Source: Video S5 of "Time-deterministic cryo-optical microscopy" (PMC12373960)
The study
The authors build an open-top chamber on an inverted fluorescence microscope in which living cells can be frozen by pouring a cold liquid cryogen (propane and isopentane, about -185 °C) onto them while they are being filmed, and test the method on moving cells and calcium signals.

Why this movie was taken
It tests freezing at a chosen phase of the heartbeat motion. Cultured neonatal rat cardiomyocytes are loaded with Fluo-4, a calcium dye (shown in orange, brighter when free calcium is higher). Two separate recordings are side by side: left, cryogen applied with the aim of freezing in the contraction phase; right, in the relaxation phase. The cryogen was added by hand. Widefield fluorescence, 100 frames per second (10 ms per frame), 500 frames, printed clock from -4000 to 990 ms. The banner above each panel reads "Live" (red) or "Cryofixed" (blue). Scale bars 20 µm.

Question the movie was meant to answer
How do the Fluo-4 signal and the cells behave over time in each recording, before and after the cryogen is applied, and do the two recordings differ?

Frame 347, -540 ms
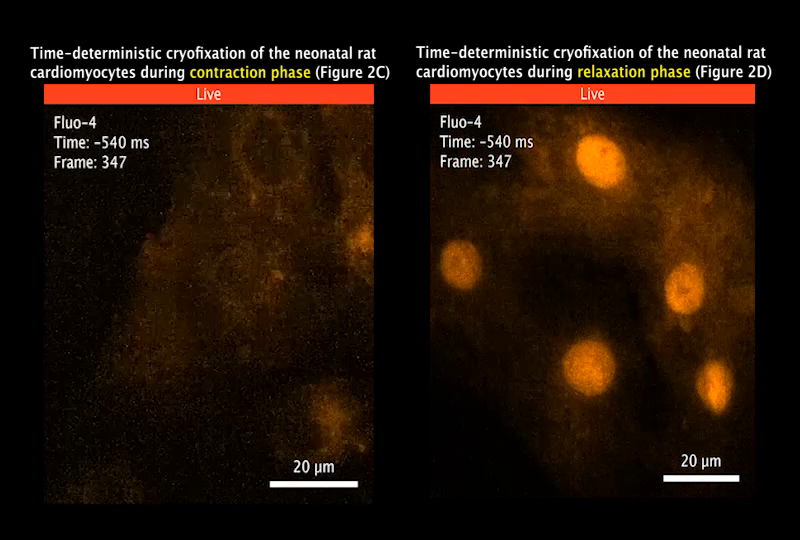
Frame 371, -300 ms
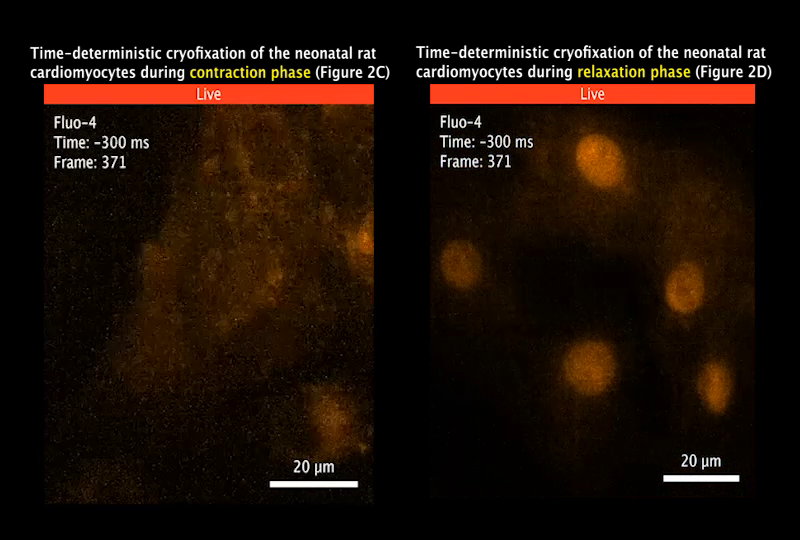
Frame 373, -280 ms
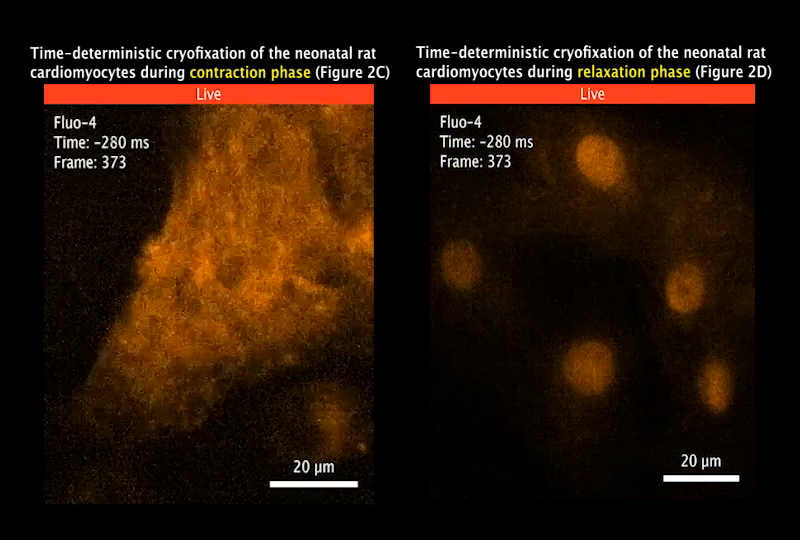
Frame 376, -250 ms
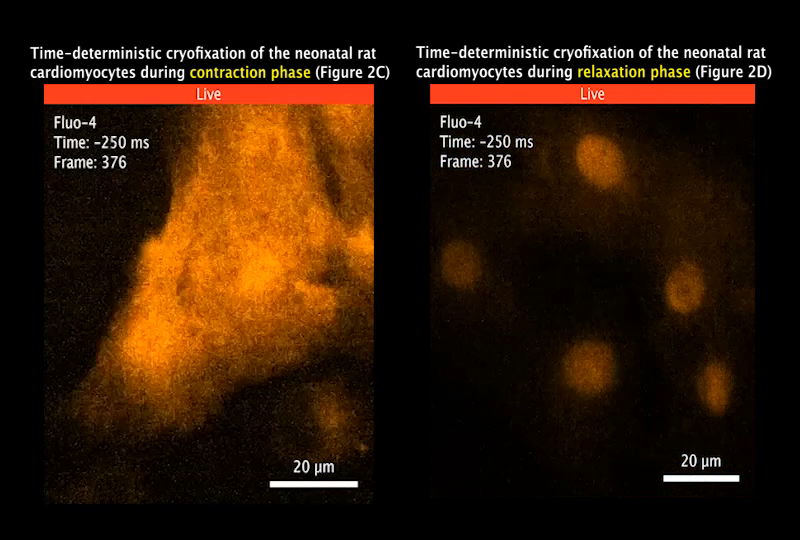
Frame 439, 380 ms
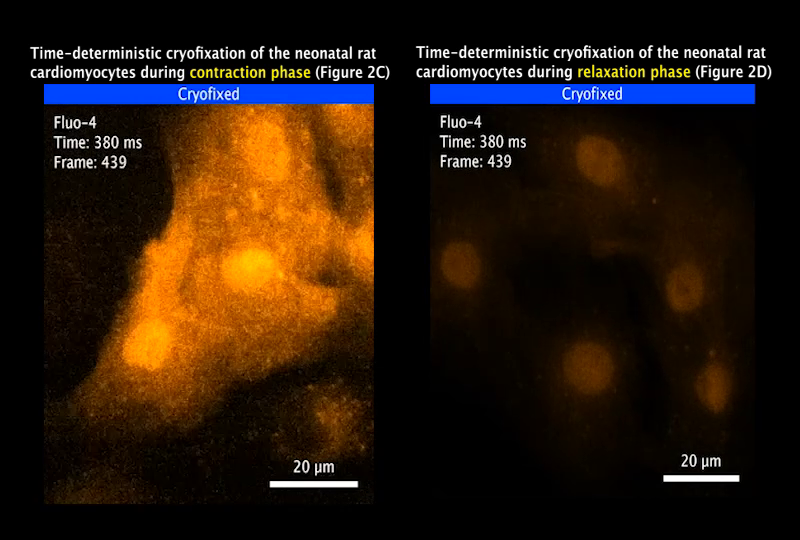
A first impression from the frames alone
The last transient before freezing appears to fall sooner than the two earlier ones. Frames: about 130 ms into the third beat (frame 385) the cytoplasm is already duller than about 180 ms into the second beat (frame 186) or 240 ms into the first (frame 86). At frame 400 it also looks dimmer than at a slightly later phase of the second beat (frame 200). The upstroke itself reached strong brightness by frame 376. The notes treated this fall as a repeat of beat two. Inference: after a 2 s pause with local store releases, the third release may be shorter or smaller. Alternatively, pouring may have disturbed focus or the bath before time zero: the upper part of the free margin looks hazier in frames 385-400 than at frame 376. Simple early cooling would be expected to slow the pumps and prolong the transient, so it does not fit easily. This matters because it tests whether the frozen state represents an undisturbed beat.

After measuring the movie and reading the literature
Last heartbeat before freezing is dimmer, not shorter
The last calcium pulse before freezing, seen in one cell, is about 6% dimmer than the one before it from its start but does not end sooner, and still parts of the picture had dimmed by about as much before that pulse began.

The cell in the contraction recording beats three times in the movie and is frozen during the third. The first reader thought this last calcium transient fell sooner. In the one frozen beat available it does not; it is dimmer throughout.

In the unclipped green channel the upstrokes come at frames 62.8, 168.8 and 372.9. Beat 3 follows the longest pause and is frozen about 290 ms after onset. All 447 of 447 blocks of beating cell are dimmer at the beat-3 peak than at the beat-2 peak, by 6.3% on average, while beat 2 matches beat 1. The deficit is there from the upstroke and stays at 4-7% until the last live frame. Each beat peaks at a median 130 ms. Just before the freezing point, brightness relative to each beat's own peak is 0.882, 0.907 and 0.925, so beat 3 is if anything slightly slower to fall, although 123 of 447 blocks go the other way. A fall only 50 ms earlier would have moved such a ratio by 0.08.

The first reader's own refutation test was a matching drop in the non-beating cell. It is there: that cell is down to 0.923 before the third upstroke (54 of 57 blocks) and a separate lower-left patch to 0.944 (19 of 21). The simplest reading is a loss of recorded light. This is inferred, and I give it 70%, because the two still regions are an imperfect reference: they rise around beat 2, fall afterwards, then stay flat, and disagree with each other between beats 1 and 2. The paper's own bleaching curve, with another lamp, would predict only about 1% in 2 s. A slightly weaker release therefore stays open. Nuclear amplitude is not reduced, which does not favour it.

Pouring is a poor explanation: the upper margin is as sharp as in beat 2 until freezing and blurs only after frame 401. The blurred comparator is beat 1. Cooling before time zero cannot be judged from one beat.

In S1 and S2, 2 of 2, a later unfrozen beat is also 5-9% lower; the right-hand recording rises instead.

Fig. 2c shows this beat but plots no trace; no other figure of it was found. The text calls the frozen moment rising, whereas the trace puts it about 160 ms past the peak, at roughly 90% of it. Correcting such drift is standard in this field (CalTrack). Conclusion: real dimming, wrongly read as an early fall, most likely optical.

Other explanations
(a) Slightly smaller release after a 2 s pause: about 25%. For: 447 of 447 blocks lower; still regions imperfectly linked. Against: still regions equally down; amplitude above baseline in the three nuclei is 1.00-1.09 of beat 2, though from a lower baseline. The cytoplasm shows no clear rise before the upstroke (25.2 to 25.7; the last 5-frame bin rises before all three beats because it contains the foot), so my draft's support for diastolic release is withdrawn.
(b) Shorter transient: about 2%; normalised fall is slightly slower.
(c) Pour disturbing focus or bath before 0 ms as cause: about 3%; deficit exists from the upstroke, margin sharp until frame 401.
(d) Early cooling slowing the beat: cannot tell; late/peak only about 2 points above beat 2, 324 of 447 blocks, while beat 2 is itself about 2.5 points above beat 1, so within beat-to-beat difference.
(e) Video artefact: no duplicate frames; mean green in cytoplasm not clipped. Codec smoothing is present and could alter sharpness.

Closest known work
Nearest: PMC8260473, CalTrack (passages opened): baseline drift in cardiomyocyte calcium recordings can come from photobleaching, loss of dye or cell damage and should be corrected or discarded before measuring transients. Same problem; differs in having no freezing. PMC12373960 (source, opened): same recording, no beat comparison. PMC7966140 (passages opened): nitric oxide reduces the next calcium transient in paced adult mouse cardiomyocytes; different cells and pacing, a lead only. Searches gave no closer title or opening. Left as new: nothing beyond a caution for this one recording.

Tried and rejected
Red channel (clips). Earlier fall by own-peak normalisation, block-wise timing and a planted 50 ms shift, repeated with live frames only: none. Late margin blur: only after freezing. Pre-upstroke brightening: not specific to beat 3. Duplicate frames: none. Still-block drift elsewhere: S1 none usable, S2 two blocks about -3%, S6 sixteen blocks about -6% over 2 s.

